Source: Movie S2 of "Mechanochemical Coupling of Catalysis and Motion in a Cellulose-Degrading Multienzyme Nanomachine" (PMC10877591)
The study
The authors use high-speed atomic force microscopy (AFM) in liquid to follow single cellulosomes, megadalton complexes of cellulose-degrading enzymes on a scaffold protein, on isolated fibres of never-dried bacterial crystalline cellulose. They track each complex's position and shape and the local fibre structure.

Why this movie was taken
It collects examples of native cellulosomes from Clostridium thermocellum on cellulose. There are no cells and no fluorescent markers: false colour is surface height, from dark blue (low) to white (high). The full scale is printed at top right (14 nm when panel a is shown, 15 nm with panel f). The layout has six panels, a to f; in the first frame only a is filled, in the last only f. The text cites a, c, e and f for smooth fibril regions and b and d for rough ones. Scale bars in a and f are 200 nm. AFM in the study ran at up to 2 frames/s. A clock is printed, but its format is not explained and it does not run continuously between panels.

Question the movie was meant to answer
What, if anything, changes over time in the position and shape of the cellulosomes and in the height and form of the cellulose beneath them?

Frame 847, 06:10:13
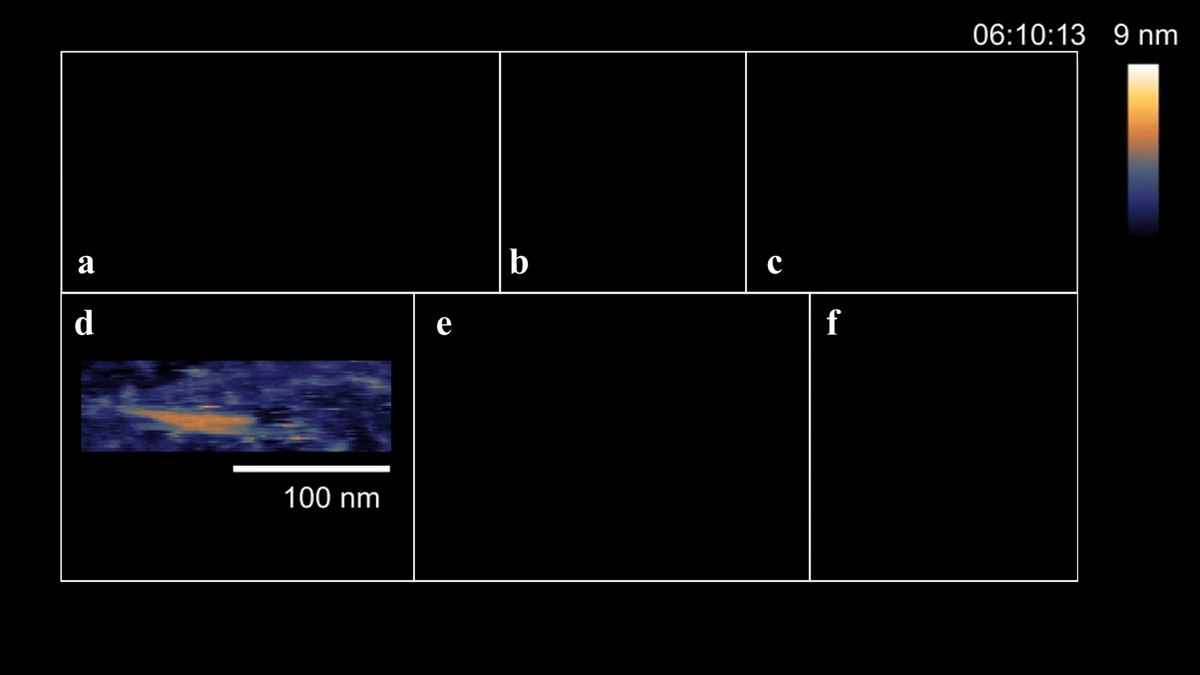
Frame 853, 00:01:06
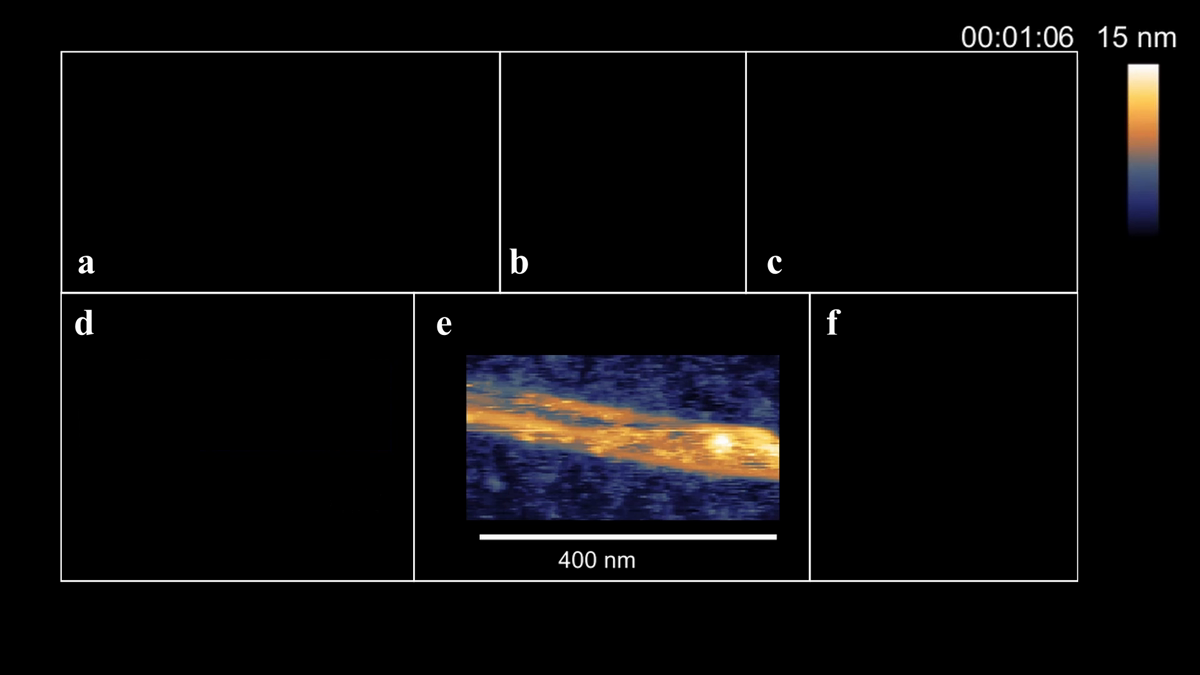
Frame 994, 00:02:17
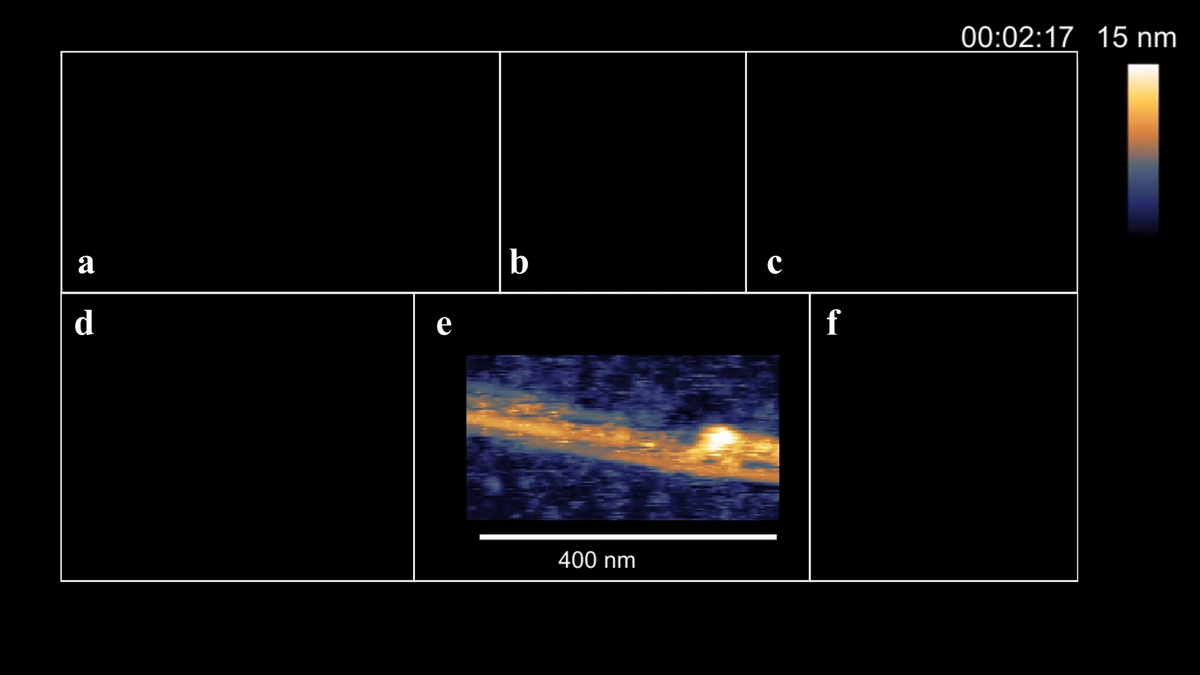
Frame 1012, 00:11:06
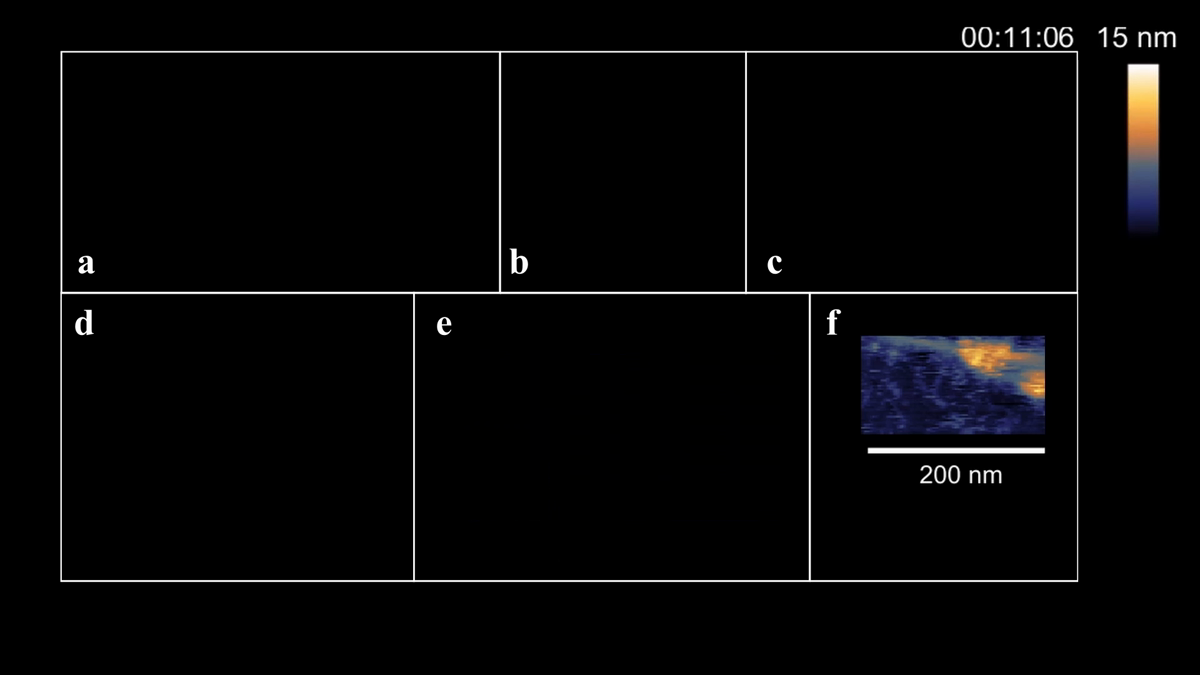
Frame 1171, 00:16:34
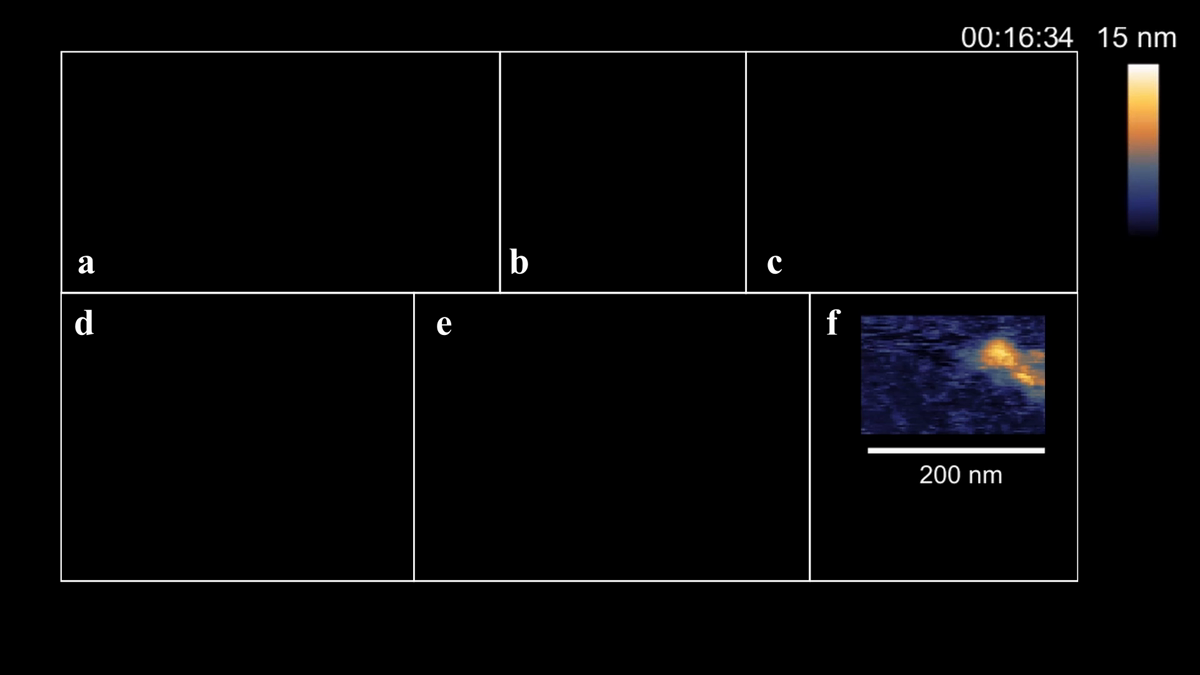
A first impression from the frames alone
A whole thin fibril vanishes in one pass, possibly too much cellulose for one complex to hydrolyse. Seen in frames: a tall body moves about 100 nm at about 0.9 nm/s, and a fibre 5-6 nm high drops to near background behind it. Established: one cellulose I chain occupies about 0.32 nm2, a cellobiose is about 1 nm long, and one CipA carries about nine enzymes. Inference: a conservative 5 x 5 nm cross-section holds about 80 chains, so complete hydrolysis would need roughly 70 cellobiose per second, about 8 per second from every enzyme at once. In panel e, a loss of about 3.5 nm over a similar width at about 5 nm/s would need nearly 200 per second. Either the rates are unusually high, several complexes act together, or much of the cellulose leaves undigested by peeling, rolling up or fragmenting. Cutting a few chains might release a whole fibril. The estimate is rough because fibril width is inferred from height.

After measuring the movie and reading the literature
One vanishing cellulose fibril fits ordinary enzyme speed
In one of two events measured, a thin cellulose fibril disappears behind a moving enzyme complex slowly enough for known enzyme rates to digest it all, while the second, much faster event does not fit; whether the cellulose was really digested was not tested in either.

A cellulosome carries about nine cellulases on one scaffold. The first reader saw one strip a thin fibril and asked whether it could digest that much cellulose. Stated first: this movie cannot show digestion. Sugar, released fragments, inactive enzyme and the number of complexes are all untested here.

The loss in panel f is real. On the fibre axis height falls from 4.75 nm (two frames) to 0.96 nm behind the body and later to background, while control strips stay near 0.1-0.2 nm. The fibre end recedes at 0.60 nm/s (0.50-0.71) and the body peak moves at about 0.7 nm/s, a little slower than reported. Until frame 1051 the picture is cut through fibre and body and then expands, so the body's sudden growth is partly editorial and volumes before and after cannot be compared. The wider view shows that the fibre has not just moved aside.

For panel f, one of two events measured, the suspected excess is not supported. With the paper's 24 chains, 0.60 nm/s needs about 14 cellobiose per second, 1.5 per enzyme; even 80 chains need about 5 per enzyme. The same laboratory published this calculation for fungal clusters: 29 per second, 8 per enzyme (PMC9442579). Bulk sugar release (Fig. S10) converts to 27-63 per second per complex in the first hour and 9-21 over 24 h at 55 C, depending on assumed mass; AFM was at 35 C. The numbers agree within an order of magnitude, so hydrolysis is sufficient, not proven.

Several measurements go against a simple reading. The fibre is 5.1 nm high, not 3.5 nm. Overall turnover of Cel7A is below its step rate. Volume in f after 1051 is too variable to exclude storage, and a larger loss follows once the body has nearly stopped.

Panel e, the second event, does not fit. The body covers about 130 nm in 27 s, outside the plotted 0-4 nm/s range; even 24 chains would need about 113 per second. The strand loses about 7,000 nm3 while the lump ahead gains about 4,000 and then shrinks. The mask was selected from the loss and the image volume is noisy; rebinding, several complexes, or mobile fibrils swept away by the tip, as this group reported (PMC8576811), could explain it.

The paper reports whole-microfibril removal and calls it multilayer-processive, but I found no sugar budget for the cellulosome. What is new is one cellulosome number with an ordinary answer and one unexplained fast event. Raw height maps of panels a, c, e and f would be the next test.

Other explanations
1. Partial non-hydrolytic loss: a freed fibril is lifted, swept by the tip or rolled up (about 25% as main route in f, 45% in e). FOR: the same group reports attacked fibrils that become mobile and are removed by the tip, and fragments that may leave the graphite (PMC8576811); in e the lump gains about 4k nm3 as the strand loses about 7k, then shrinks; in f the body volume rises slightly and a large loss follows after it stops. AGAINST: in f the edge recedes gradually with the body and no detached piece is seen. Not tested: supernatant, tip-force change.
2. Several complexes in the body (about 20% in f, 40% in e; can coexist with others). FOR: body peaks of 13-14 nm, pre-existing lumps. AGAINST: no separate bodies resolved in f. Not tested: counting.
3. Panel e's rapid hop is mixed motion, such as rebinding or a sliding loose strand (about 40%). FOR: about 65 nm between two images 11 s apart; the published speed plot ends at 4 nm/s. AGAINST: the body stays in line with the strand.
4. Cropping, drift or colour scaling fakes the loss (under 5% in f). AGAINST: control strips near 0.1-0.2 nm, lower right lump stays, wider view after 1051 shows bare background. The crop does spoil the volume comparison.

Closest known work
PMC9442579 (nearest; opened, passages): the same budget for fungal cellulase clusters: fibril about 3.5 nm, about 24 chains, 1.2 nm/s, 29 cellobiose/s, 8/s per enzyme. Same: whole-fibril removal behind a moving enzyme group and the arithmetic. Differs: free T. reesei enzymes. Left as new: only the cellulosome number for one event (f) and the misfit of one event (e).
PMC8576811 (opened, passages): cellulosomes cut fibres; loosened fibrils move, are removed by the tip, and fragments are degraded or leave the graphite. Same: loss without full hydrolysis. Differs: fragmentation at stably bound sites.
PMC10877591 (source, opened): the event itself.
PMC4828794 (listing only, a check, not opened): CBH I peeling of microfibrils.
PMC13010264 (listing only, a check, not opened): time-lapse AFM of bacterial cellulose and slowing of conversion.

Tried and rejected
Volume conservation across the whole pass in f: the total below row 337 looks nearly constant (about 16k nm3), suggesting roll-up, but the incoming body is half cropped until 1051, so invalid. Volume after 1051 in f: depends on the frames chosen, so it is not used as evidence against storage. First panel e volume run included black margins and was discarded, redone. Whole-image volume in e is too noisy to decide loss versus storage. Panel a was turned into height maps but not budgeted; panel c was not analysed. The 80-chain estimate is not excluded, but is only about 5/s per enzyme. A search for a per-complex turnover number gave none.

